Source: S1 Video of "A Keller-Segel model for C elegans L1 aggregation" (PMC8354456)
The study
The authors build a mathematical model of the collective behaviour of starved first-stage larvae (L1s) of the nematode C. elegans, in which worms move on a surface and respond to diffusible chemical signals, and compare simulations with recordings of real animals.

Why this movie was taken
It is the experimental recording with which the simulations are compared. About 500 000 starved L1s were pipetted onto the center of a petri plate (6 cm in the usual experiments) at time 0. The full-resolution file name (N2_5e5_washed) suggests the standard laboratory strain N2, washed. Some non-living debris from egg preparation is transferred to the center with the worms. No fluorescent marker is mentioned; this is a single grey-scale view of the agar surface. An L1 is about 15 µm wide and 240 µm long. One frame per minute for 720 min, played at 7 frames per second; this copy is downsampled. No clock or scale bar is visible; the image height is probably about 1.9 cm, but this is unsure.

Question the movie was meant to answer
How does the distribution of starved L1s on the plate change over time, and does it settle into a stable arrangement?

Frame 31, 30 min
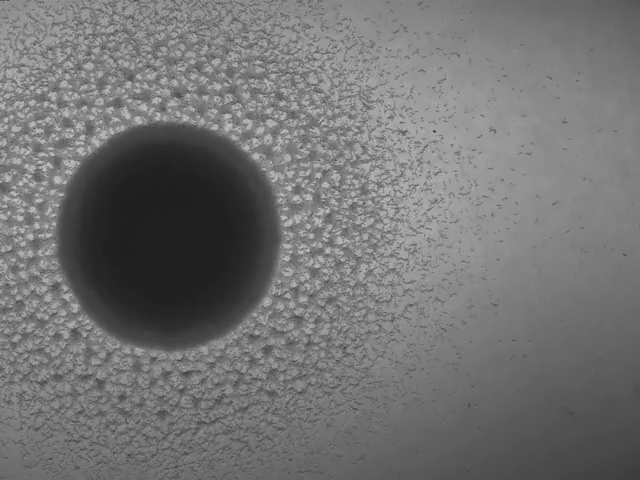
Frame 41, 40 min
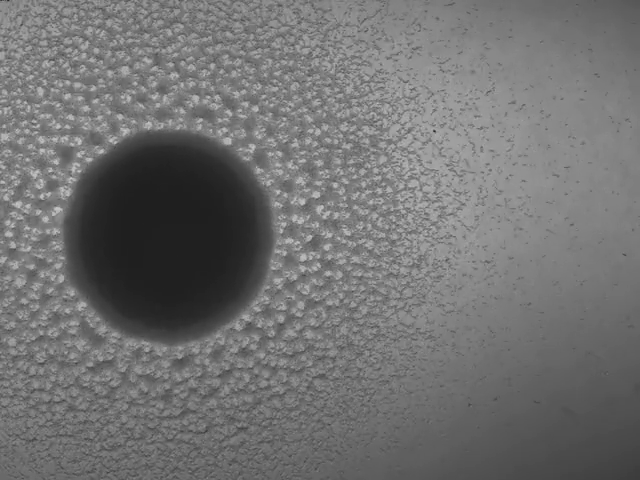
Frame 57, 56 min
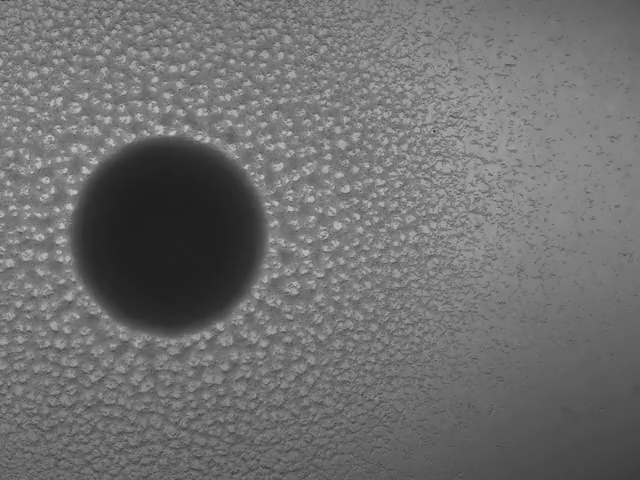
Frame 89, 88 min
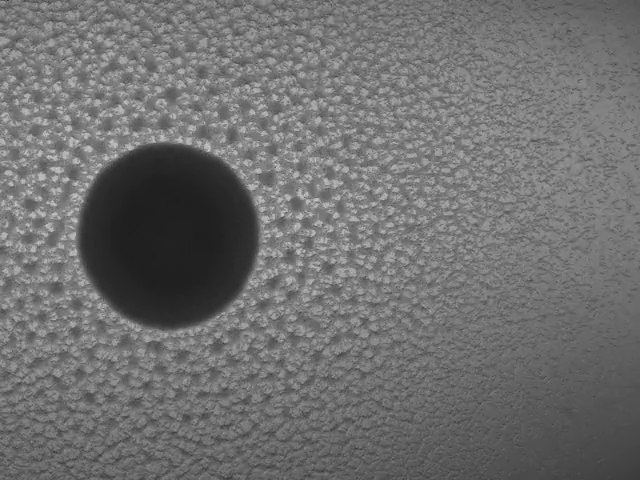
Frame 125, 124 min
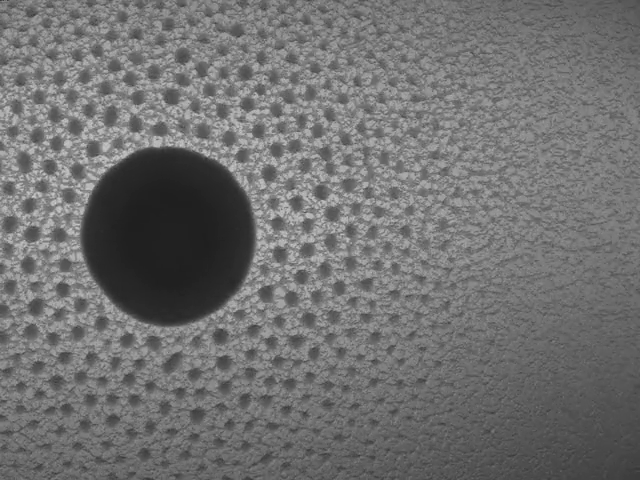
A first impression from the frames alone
Larvae clump, invert into a sheet with holes, then clump again before the pattern locks. Seen: dark knots at about 30 min fill in to a continuous sheet with isolated bright gaps by 40-61 min. Dark knots return from about 82 min, and many then keep their places. Inference: the crowd may pass through spot, hole and spot states as local density rises with outflow and later falls, or as cohesion changes. If so, density selects the geometry and the first clumps are not simply failed versions of the later ones. The background does not describe this inversion, and an attraction-repulsion model started from a central crowd should be tested for it.

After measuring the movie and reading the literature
Larvae form a shifting mesh before clumping
On one plate, about 40-70 minutes after release, starved worm larvae near the drop formed a crowded sheet with short-lived gaps, which gave way at about 75-100 minutes to lasting round clumps while the overall darkness of the crowd changed little, so falling crowding is unlikely to explain the switch.

Three tests this claim needs could not be done: a second plate, tracking of single worms, and a random model of worms that exclude each other. What follows rests on one plate.

Half a million starved larvae leave a drop and spread over bare agar. The first reader saw clumps, then a sheet with holes, then clumps, and suggested that local density picks the geometry. The last two stages are real near the drop. The first is not established, and falling density is unlikely to end the hole stage.

From about 40 to 70 min the crowd is a connected dark sheet with separate bright gaps. Gaps outnumber dark pieces in 4 of 4 broad rings, and dark pieces outnumber gaps later. In narrow rings, skew becomes negative in 10 of 14, clearly so in 7; the 4 outermost never do. A random layer with saturating darkness gives skew just as negative, but about a quarter of the topology and less variance. Spacing near 0.5 mm is only suggested: no spectral band clearly exceeds random rods. The gaps are fleeting; the pattern is nearly uncorrelated with itself after 8-16 min.

Dark knots at about 30 min are visible but no more numerous than uncapped random rods, and they vanish within 8 min. They do not predict the final pattern; correlation with the 172-min pattern rises from 0.02 at 56 min to 0.72 at 124 min.

Optical density does not track the switch. In 9 of 9 readable rings the holes end at no lower density than they began, and in 10 of 10 the return comes within about 8% of peak density. Against this, density is at or slightly past its peak in all ten, the innermost broad ring thins by 9% first, darkness is an imperfect count in piled worms, and thinner regions clump later. The switch coincides with the end of outward flow. Rising attraction or retention is my inference; a chemical cue, a changing water film and loss of mixing are untested.

The source paper analyses only the last frame (Fig 7), and no mesh stage was found in the passages read. Its S6 simulation passes from rings with some holes to stripes and spots over days; S5 and S8 go straight to spots. The nearest paper, on the same assay, reports fleeting fluctuations without order and then sudden clumps. Networks that collapse into aggregates as attraction rises are known in other C. elegans crowds. What remains new is the mesh in starved L1s and its end without thinning. Plates without ethanol, controlled humidity and full-resolution replicates would test it.

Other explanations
1. Density alone selects spots or holes (first reader's leading idea). For: the 4 outermost of 14 rings never show holes and clump later; density-selected holes are known in worms on food. Against: 9 of 9 rings end holes at no lower OD than they began. About 0.1 for the holes-to-clumps step; likelier as a condition for holes to appear.
2. Outflow keeps worms mixed, and clumping starts when it stops, with attraction unchanged. For: timing. Against: not separable from consequence. About 0.2.
3. Packing or optical limit: a near-full layer with chance gaps, so there is no true mesh state. Reproduces the negative skew; about 4-fold too little topology and lower sd. Needs an excluded-volume model, not run. About 0.13.
4. Compression or display artefact. Against: far-field brightness steady near 105, no jump in frame differences. About 0.02.
Within the best explanation, the source of rising attraction is open: attractant or ethanol metabolism (round clumps need ethanol), or surface tension (where aggregates come with MORE humidity, opposite to simple drying). Neither tested.

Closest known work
Nearest: PMC4445038 (Artyukhin 2015; opened; its figures not viewed). Same assay, one million larvae in Fig 1. In the first hour 'local density fluctuations quickly appear and disappear' with 'no sign of any order or correlation'; after 1-2 h they amplify into round aggregates. So transient early knots and late locking are known. Left as new: the connected sheet with gaps between these stages, and its end without a fall in OD.
PMC6379388 (Sugi 2019; opened). Dense worms on foodless surfaces form remodelling networks of compartments (431 um on average in one setting); as humidity strengthens attraction the network collapses into aggregates. Same kind: mesh to clumps with rising attraction. Differs: imposed humidity, different culture, not starved L1s spreading from a drop.
PMC7202895 (Demir 2020; opened). Density selects dots, stripes, holes; N2 holes at 6000 worms/cm2. Differs: bacteria and oxygen; Artyukhin found little oxygen effect on L1 clumping.
PMC13252393 (2026 preprint; opened). Adult branching network then feeding wave, no clump array.
PMC12665682 (review; opened). Lists L1 clumps and networks as separate works; no L1 mesh in the passages returned.

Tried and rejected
Skewness as sole proof of holes: rejected, capped random rods mimic it. A distinct first clump phase: not supported against uncapped rods. Density fall as main cause of return: disfavoured by ring counts. Early knots as seeds of later clumps: no correlation. A plate-wide clock: rejected, clumping is later farther out. A clear periodic order in the mesh: not shown, no spectral band clearly exceeds random. Direct comparison of times with simulation: not meaningful (S6 runs 55 h). Null rods assume a worm width and OD, so absolute counts are approximate; only 4 repeats were run although the printout says 10. Searches for thin-film nematode collectives found nothing relevant. Not run: worm tracking, excluded-volume null, capped-null spectrum, replicate plates.

